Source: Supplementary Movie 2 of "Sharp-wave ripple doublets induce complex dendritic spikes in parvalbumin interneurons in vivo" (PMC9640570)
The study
The authors image calcium in the long thin dendrites of CA1 PV+ interneurons with fast 3D acousto-optical two-photon microscopy, while an electrode in the same hippocampus records the local field potential to detect sharp-wave ripples (SPW-Rs), brief synchronous network events. Mice are awake, head-fixed and water-restricted, and are given small amounts of water.

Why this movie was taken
It shows one PV+ cell in a PV-Cre mouse, labelled by virus with the calcium sensor GCaMP6f (green, brighter when calcium rises). Ribbons fitted along 10 of its dendrites in stratum oriens (1568 µm in total) were scanned simultaneously, motion-corrected and projected into 2D, so each dendrite is laid out as a vertical strip, side by side. The red dashed inset enlarges the boxed lower part of the first two strips in pseudo-colour (colour scale not given). The clock is in ms and runs from 0 to 4464 ms; ribbon scanning in the study averaged about 64 Hz. No scale bar.

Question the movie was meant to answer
Does calcium change in these dendrites during the recording, and if so when, in which dendrites and where along them?

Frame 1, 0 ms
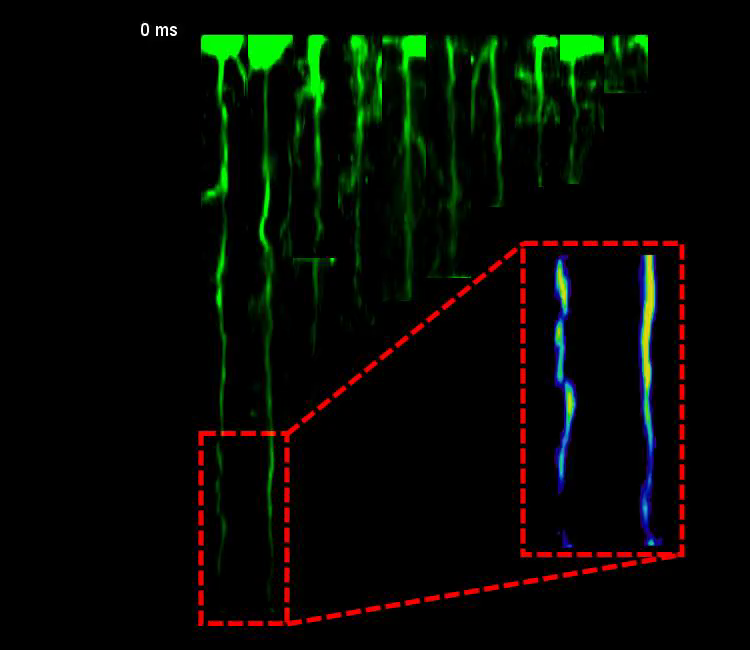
A single CA1 parvalbumin interneuron, a fast-spiking inhibitory cell, is being read out along ten dendrites in stratum oriens. In other work, these thin, mostly spineless dendrites collect many excitatory inputs from pyramidal cells, and the cell answers with brief, precisely timed inhibition of pyramidal cell bodies and proximal dendrites. During sharp-wave ripples, many pyramidal cells fire together, so excitation can converge on the dendrites within tens of milliseconds. Calcium could then enter through calcium-permeable AMPA receptors, NMDA receptors or voltage-gated channels, locally at active inputs or more widely if the dendrite itself becomes regenerative. GCaMP6f reports that rise, though it lags and outlasts the electrical event. Back-propagating spikes are known to weaken along these dendrites, so a strong distal signal would be informative.

For now the cell gives only a starting level. The thick ends at the top of several strips, probably at or near the soma, are brightest, and the processes dim as they thin distally, as sensor amount and dendrite volume alone would predict. In the enlarged distal segments, the first dendrite is patchy and the second more continuous. These patches could be varicosities, uneven sampling or local calcium; one frame cannot separate them or establish that the cell is at rest.

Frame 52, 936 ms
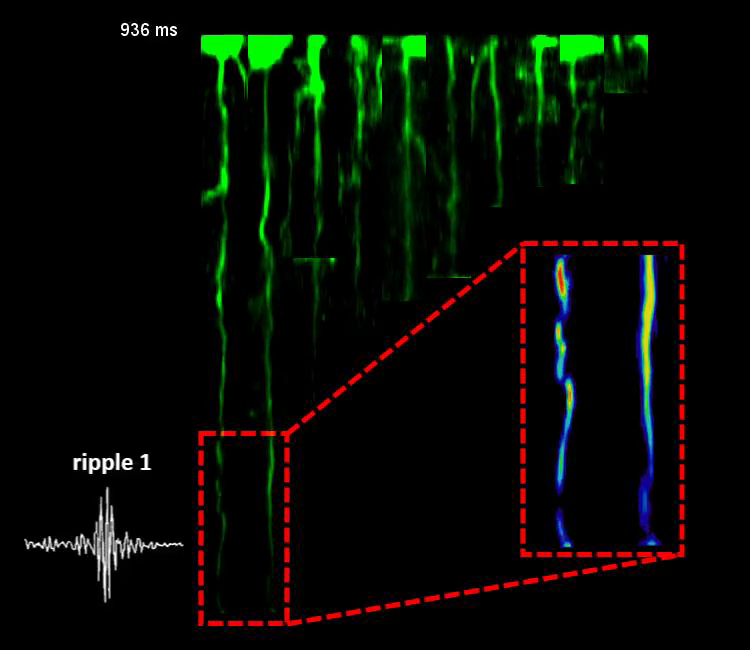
The hippocampal network has just produced a ripple, and the cell's first dendrite shows a small calcium rise in its distal segment. Through about 750 ms this dendrite only flickered around its starting level. By 936 ms, with ripple 1 marked, its most proximal enlarged patch is at its highest so far, neighbouring patches are somewhat stronger, and the faint tip is more continuous. The second dendrite does not follow: its distal end is, if anything, weaker, and the proximal dendrites show no clear change.

That contrast argues against a calcium signal spreading evenly through the cell. Synchronous pyramidal-cell input onto this branch is a plausible cause, but the rise is modest, and one frame cannot exclude noise or residual movement, or show whether it began before the ripple. The bright patches have kept their positions throughout, so most of the initial patchiness probably reflects dendrite shape or sampling rather than local calcium.

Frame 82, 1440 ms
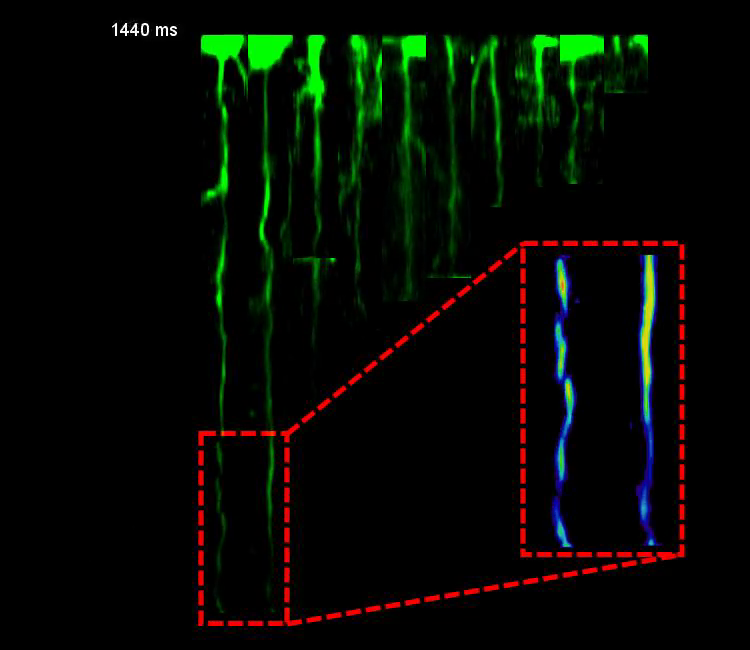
The calcium rise in the distal part of the first dendrite has developed into a brief local transient and partly subsided. The segment as a whole peaks near 1.8 times its quiet level at about 1150 ms. The second patch more than doubles by 1008 to 1080 ms and the terminal stretch rises about fivefold by about 1190 ms, whereas the first and third patches gain only a third to a half. By 1300 ms the three proximal patches are falling, and by 1440 ms the first and third are near their starting level, but the tip is still over three times its quiet level and well above its level at 936 ms.

Several sites rising together make noise at one site less likely. The displayed signal behaves like a running average over about 270 ms, so persistence across neighbouring samples adds little and the small stagger between peaks cannot be ordered. The slow decline fits calcium clearance combined with GCaMP6f decay. The second dendrite shows no matching transient, favouring local entry, probably from clustered synaptic input, possibly boosted by voltage-gated channels. The first dendrite's own shaft is a weaker control, because from 1296 ms its displayed signal steps back and repeats its opening samples.

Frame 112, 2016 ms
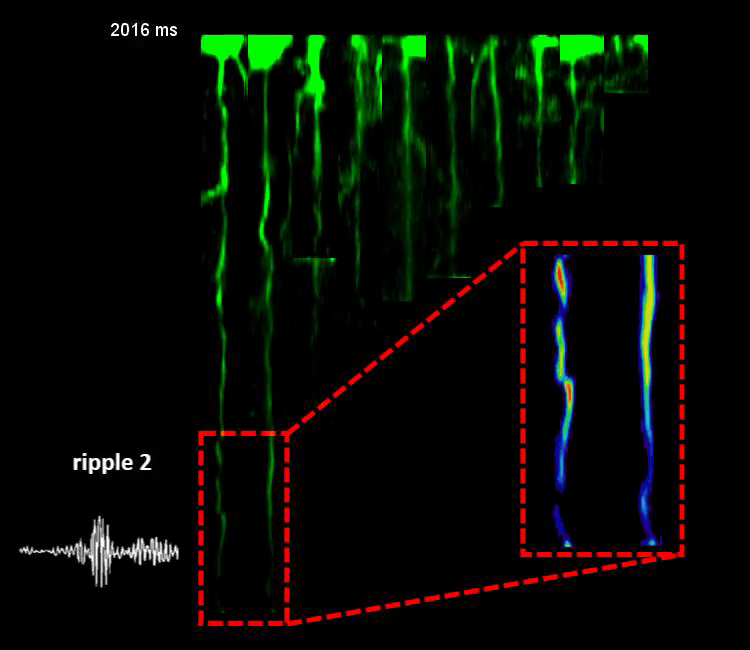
The first dendrite responds again as the network produces ripple 2, after its calcium had settled from the first event. From 1440 to about 1900 ms the proximal patches stayed low while the terminal stretch faded slowly and became discontinuous, which fits continued calcium clearance and GCaMP6f decay there. Between 1908 and 2016 ms the third patch rises by about 60% and the first and second by 25 to 30%, and bright cores form in the first and third. The terminal stretch is still faint, and the second dendrite shows no matching rise.

A second rise on the same branch, again at a marked ripple, makes chance noise a weaker explanation and supports recurrent ripple-associated drive. The patches brighten together, so this interval shows no propagation between them. Near-simultaneous pyramidal-cell inputs could produce that pattern, as could a dendritic spike invading unevenly. The rise is visible slightly before the mark, from about 1944 ms, but temporal averaging in the display could place it early. The first dendrite's shaft cannot help here, because its displayed signal has been repeating earlier samples since 1296 ms. Whether the signal reaches the tip is not yet clear.

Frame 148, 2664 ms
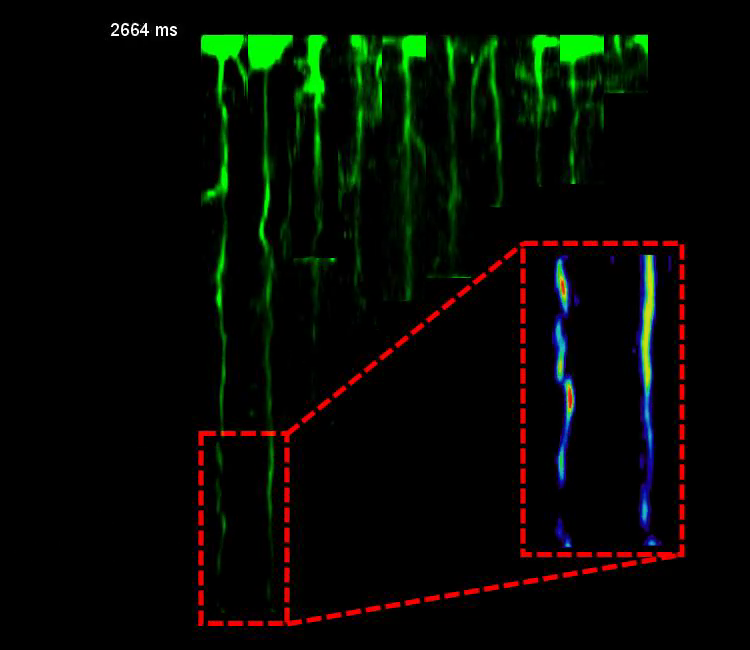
The cell's second ripple-associated calcium transient now involves the whole enlarged distal segment of the first dendrite, then largely subsides. By 2088 ms all three proximal patches have bright cores and signal runs continuously to the tip, settling the earlier doubt about whether it is reached. The segment peaks at about three times its quiet level at 2232 to 2304 ms, has lost roughly half of the rise by about 2430 ms, and at 2664 ms its tip is broken up again while cores of the first and third patches remain.

All parts of the segment reach half of their rise within about 30 ms of each other, less than one displayed sample, so no direction of spread can be read. The display averages over about 270 ms; one brief calcium entry followed by GCaMP6f decay would then appear as a rise of about 200 ms and a half-width of 320 to 380 ms, close to what is seen, so prolonged or repeated entry need not be invoked. Strong clustered input is a plausible cause: in slices, near-synchronous inputs to oriens dendrites of PV+ cells summate supralinearly through NMDA receptors [PMC6839945]. A regenerative dendritic event would also fit. The second dendrite shows no matching rise. The first dendrite's shaft cannot test back-propagation, because its displayed signal repeats samples first shown from 720 ms, and the fifth and sixth strips also begin to repeat their openings, from about 2232 and 2000 ms.

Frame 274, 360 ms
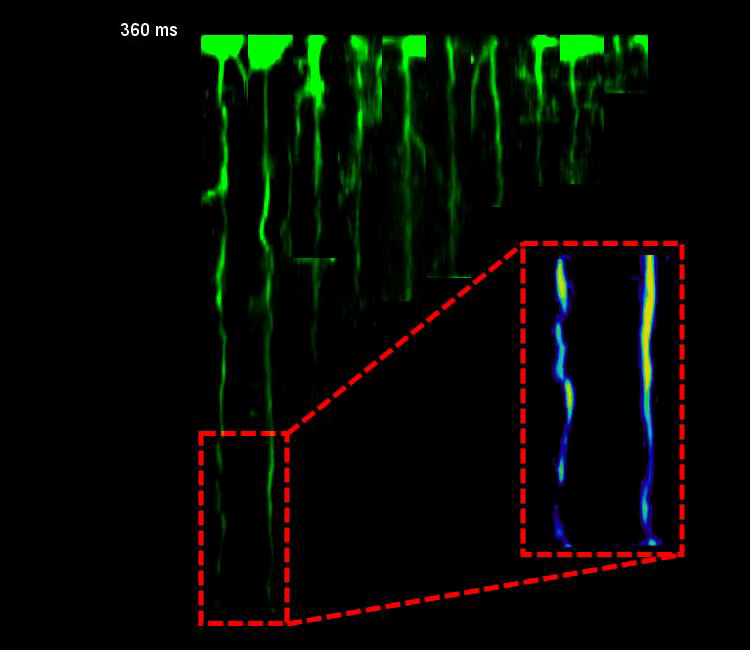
The first dendrite completes its recovery from the second ripple-associated event, and no new segment-wide transient appears before the clock restarts. The bright cores left at 2664 ms shrink unevenly: at 3024 ms only the third patch keeps one, at 3384 ms only the first does, and by 3780 to 4176 ms both are gone and the tip is faint. The first patch's late brightening, from about 3170 to 3420 ms, is as large as its own response to ripple 1, so a change confined to one patch is weak evidence of anything; it may be noise or a small local input. A slow tail would also be expected, because in other work fast-spiking basket cells extrude calcium slowly and buffer it strongly, partly with parvalbumin.

The outer half of the second dendrite brightens by roughly 15 to 30% from about 3780 to 4100 ms, with no ripple marked. This could be weak calcium entry or a small shift of the branch in its ribbon; it is far smaller than the first dendrite's response to ripple 2. The clock then returns to 0, so the 360 ms frame is probably a replay of the quiet period before ripple 1. Its moderate, patchy signal should be read as the pre-event level, not as a later response.

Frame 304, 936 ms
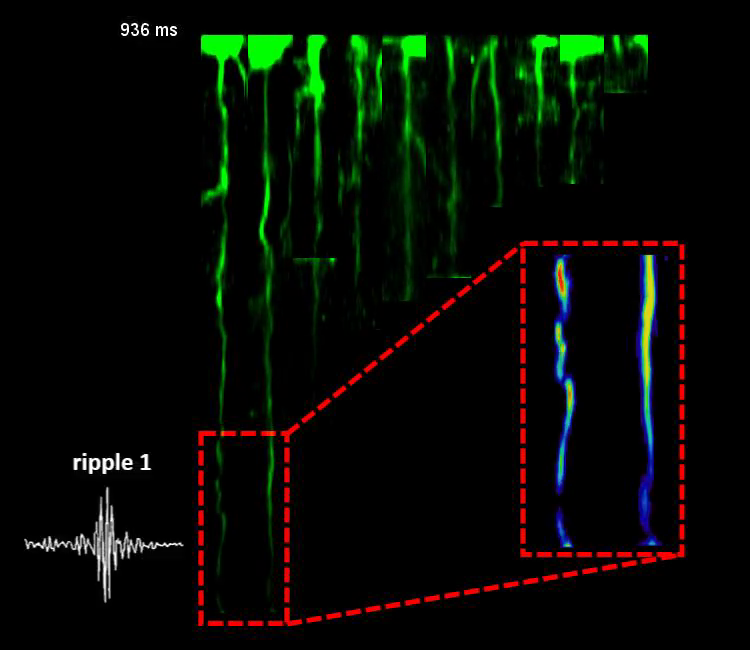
The cell shows the same early response to ripple 1 again, because the movie is looping: the clock, the ripple mark and the calcium pattern match the first pass. This is therefore not a third event, and the evidence for repeated recruitment still rests on two ripples.

The replay does help with onset. The first dendrite's distal patches stay low or flicker weakly until about 720 ms. By 828 ms, before the mark is seen, the most proximal enlarged patch and the third patch already have small bright cores. By 936 ms the first is stronger, the second has risen and the tip is more continuous, while the third has slipped back slightly. Pyramidal-cell activity building up before the ripple could drive this, but the early step barely exceeds flicker. The display's averaging over about 270 ms could also place the rise up to about 135 ms early if it is centred on each sample, so entry before the ripple is not shown. The second dendrite's distal end again dims slightly, so it does not share the rise.

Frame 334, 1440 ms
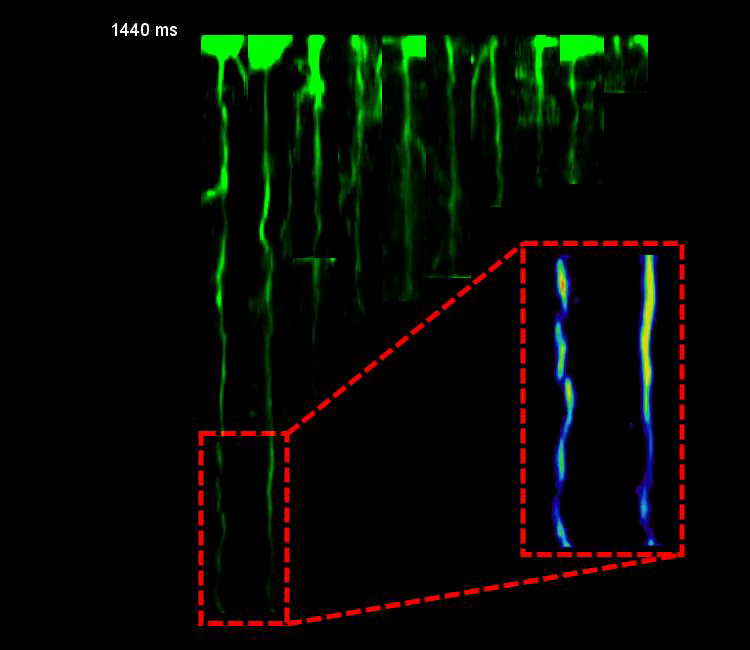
The first dendrite goes through its ripple 1 transient again in this replay, so this adds detail but not another event. The second patch and the near end of the third already have bright cores by 1008 ms and are near their maximum there. The second patch is still high at 1188 ms, when the tip is at its strongest, and the patches are clearly lower by 1296 ms.

If the strips share one scale, 1568 µm in total makes this segment very roughly 100 µm long. Buffered calcium would probably diffuse too slowly to link sites that far apart in this time, so separately timed inputs or an electrical event admitting calcium at several sites fit better. The displayed fall is stretched by averaging over about 270 ms, so it is compatible with GCaMP6f decay after a brief entry but does not measure clearance. The ripple mark stays up for about 500 ms, so it labels the event rather than measuring its duration. The second dendrite again shows no matching transient.

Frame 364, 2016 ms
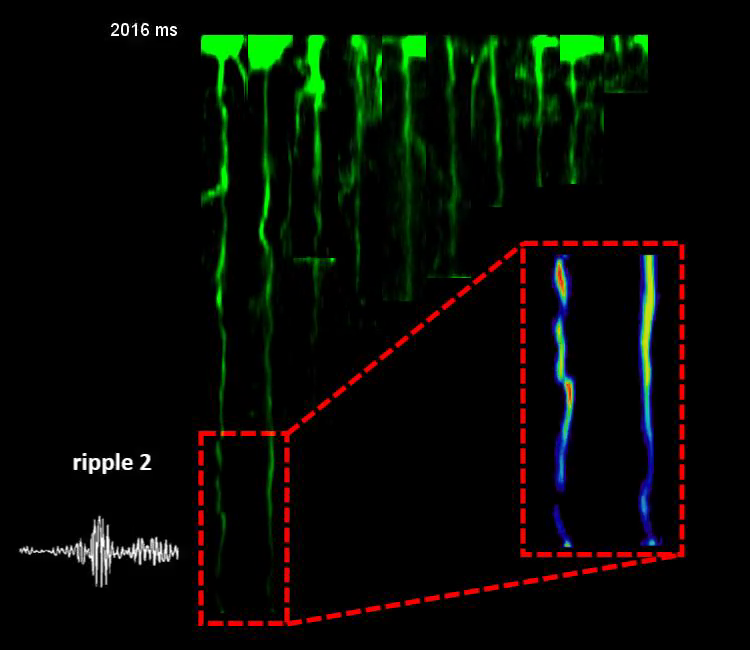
The first dendrite begins its ripple 2 response again in the replay, so this is still the same second event. Its distal segment first finishes clearing calcium: the patches sink between 1440 and about 1728 ms, the tip breaks up more slowly, and the patches stay low through 1908 ms. The new rise therefore does not ride on an obvious residue of the first. As before ripple 1, it becomes visible shortly before the mark, with cores in the first and third patches by about 1980 ms, but averaging in the display is enough to explain a lead of this size.

The first and third patches show bright cores first because they start brighter, probably being thicker or richer in sensor, and so cross the display's bright range sooner. In the earlier pass the second patch and tip reached half of their rise within about 20 ms of them, so these sites need not receive the earliest pyramidal-cell input. The second dendrite remains steady, favouring a local response. The first dendrite's shaft repeats earlier samples here, so it cannot show whether the signal extends toward the soma.

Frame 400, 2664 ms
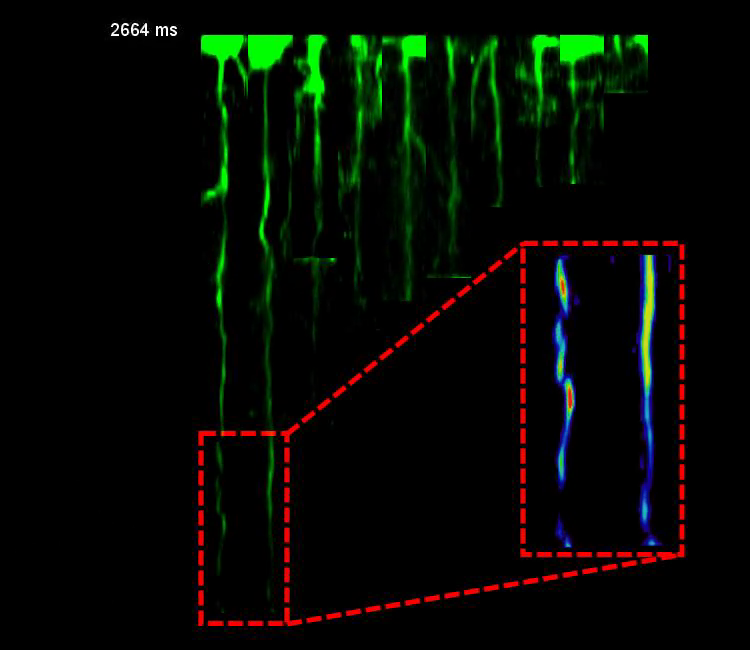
The first dendrite runs through its ripple 2 transient again in this replay, so two separate events remain the total. The terminal stretch fills in by 2088 ms, is strongest at 2160 to 2232 ms, as early as the other parts, and is then the first to fade: it has lost half of its rise by about 2365 ms, against about 2400 to 2510 ms for the rest.

The tip's peak therefore gives no sign of delayed distal input or slow invasion by a dendritic spike. Its early fade could reflect fast calcium clearance in a thin process with much membrane for its volume, or briefer entry there. Most of the segment falls by about a third to two thirds of its rise between 2304 and 2448 ms, as if entry had stopped. A small core then lingers in the second patch to about 2520 ms and in the first and third to 2664 ms, fitting slow unloading of calcium buffers or simply their higher starting brightness. The second dendrite's distal end changes only within flicker, so it again does not join.

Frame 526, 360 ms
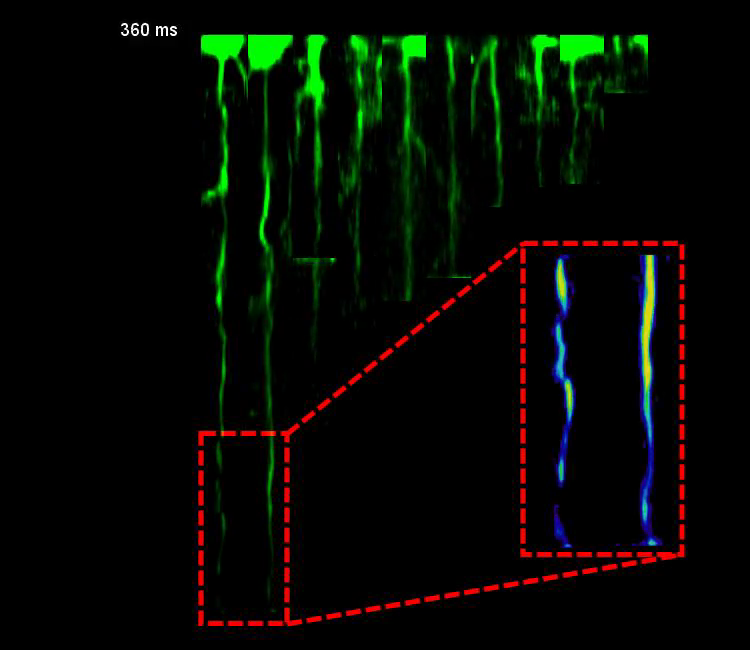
The first dendrite returns to its quiet level after ripple 2, and the clock then restarts. This is the same recovery replayed, so the total stays at two events, both at marked ripples.

The first patch loses its bright core by 3024 ms but regains one at 3384 ms, while the third patch does the reverse. A steady slow tail cannot produce that, so the slow buffer unloading I suggested for these cores is less secure; flicker or small local inputs fit better. By 3780 to 4176 ms both patches are somewhat below their level at 0 and 360 ms, so the branch keeps no visible calcium load. The second dendrite's outer half has also declined since 0 ms, apart from its brief brightening at about 3780 to 4100 ms, so slight bleaching or baseline drift could explain that difference.

The distal patches never rise together in this stretch, with no ripple marked. Even with averaging over about 270 ms, an event as strong as the response to ripple 2 would have shown. That supports ripple-linked recruitment, though two events cannot prove it.

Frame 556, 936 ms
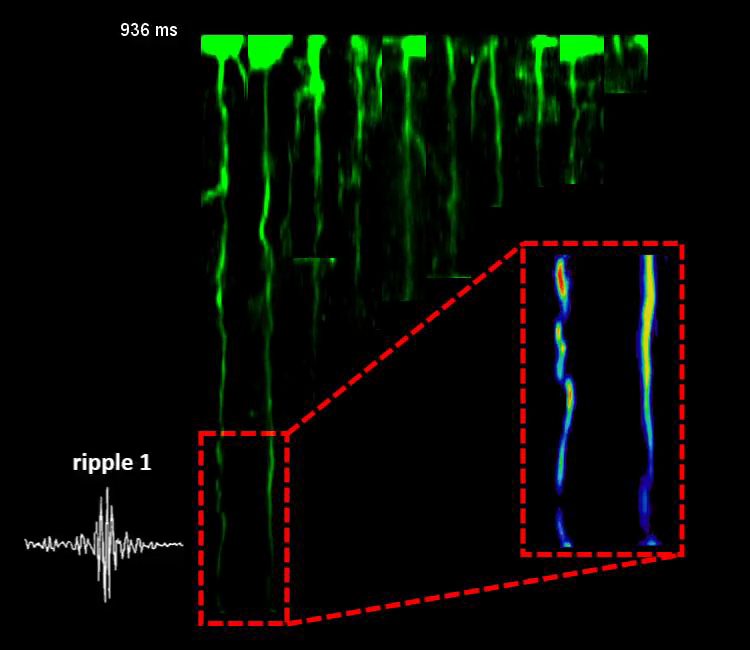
The first dendrite enters its ripple 1 response for a third time, but this is the same recording looping, so the evidence still rests on two ripples. Calcium in its distal segment stays low through 720 ms, bright cores appear in the first and third patches at 828 ms, and by 936 ms the first is stronger and the second has joined.

The tip is part of this early response: at 936 ms it is about twice its level at 360 ms, although still dim. The rise from 864 ms onward thus already involves most of the segment, unevenly, rather than a few sites only. Clustered pyramidal-cell input around the ripple could probably produce this. GCaMP6f's lag would place entry slightly earlier than the fluorescence, while averaging in the display could make the fluorescence appear early, so the order of entry and ripple stays open. The second dendrite's distal end dims instead, so it does not share the rise.

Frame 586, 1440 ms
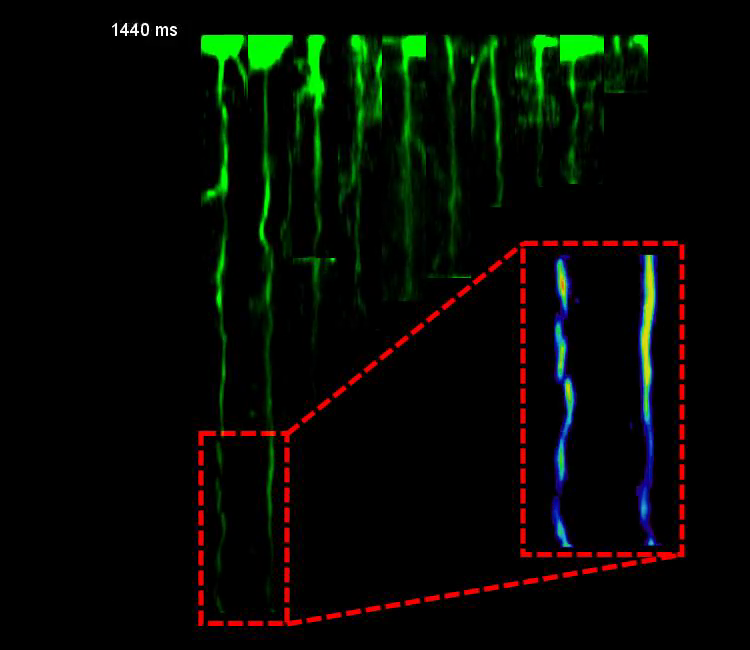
The first dendrite goes through its ripple 1 transient for a third time; this is the same recording looping, so only two events support the link to ripples. The second patch reaches its plateau by 1008 ms and the terminal stretch is strongest around 1150 to 1220 ms. Half-rise times differ less, about 950 ms against 980 ms, so the late tip peak mostly reflects a longer response there. By 1296 ms the second patch has dropped clearly, so calcium entry there has probably largely stopped, while the tip is still about four times its quiet level.

The tip loses half of its rise only near 1490 ms, some 200 ms after the second patch. After ripple 2 the tip fades first instead, so slow clearance is not a fixed property of this branch; later input to the tip after ripple 1 is one possibility. Ripple 1 also leaves the first and third patches much weaker than ripple 2 did, while the tip gains about as much in both, suggesting that different parts of the segment are recruited to different degrees. The second dendrite again shows no matching transient.

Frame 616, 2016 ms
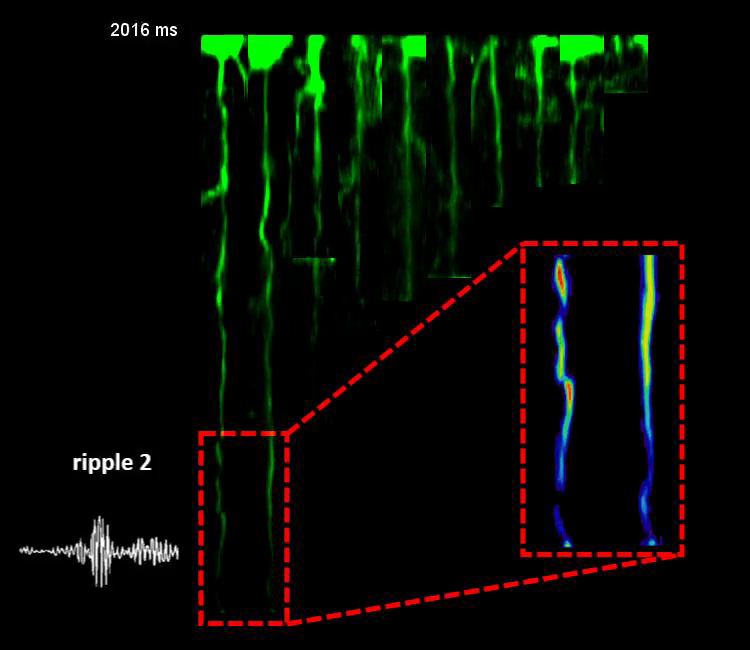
The first dendrite finishes clearing its ripple 1 calcium and then begins its ripple 2 response. This is the third showing of the same recording, so the count stays at two events. Its proximal patches lose most of their remaining signal by about 1550 to 1650 ms, while the terminal stretch keeps fading until about 1870 ms, in keeping with its longer response. The patches then stay low until they brighten between about 1940 and 2016 ms.

At 2016 ms the terminal stretch is still fainter than at 1440 ms, even as the proximal patches exceed their level then. A uniform focus or brightness shift would not produce that split. The difference largely reflects the tip's slow decay from ripple 1, on which its new rise is only just starting; in earlier passes it caught up within about 70 ms. It is therefore weak evidence for calcium entry that starts proximally. Clustered pyramidal-cell input to the whole segment remains a plausible cause. Uneven movement is not fully excluded. The second dendrite's enlarged segment is steady or slightly dimmer, so again it does not join.

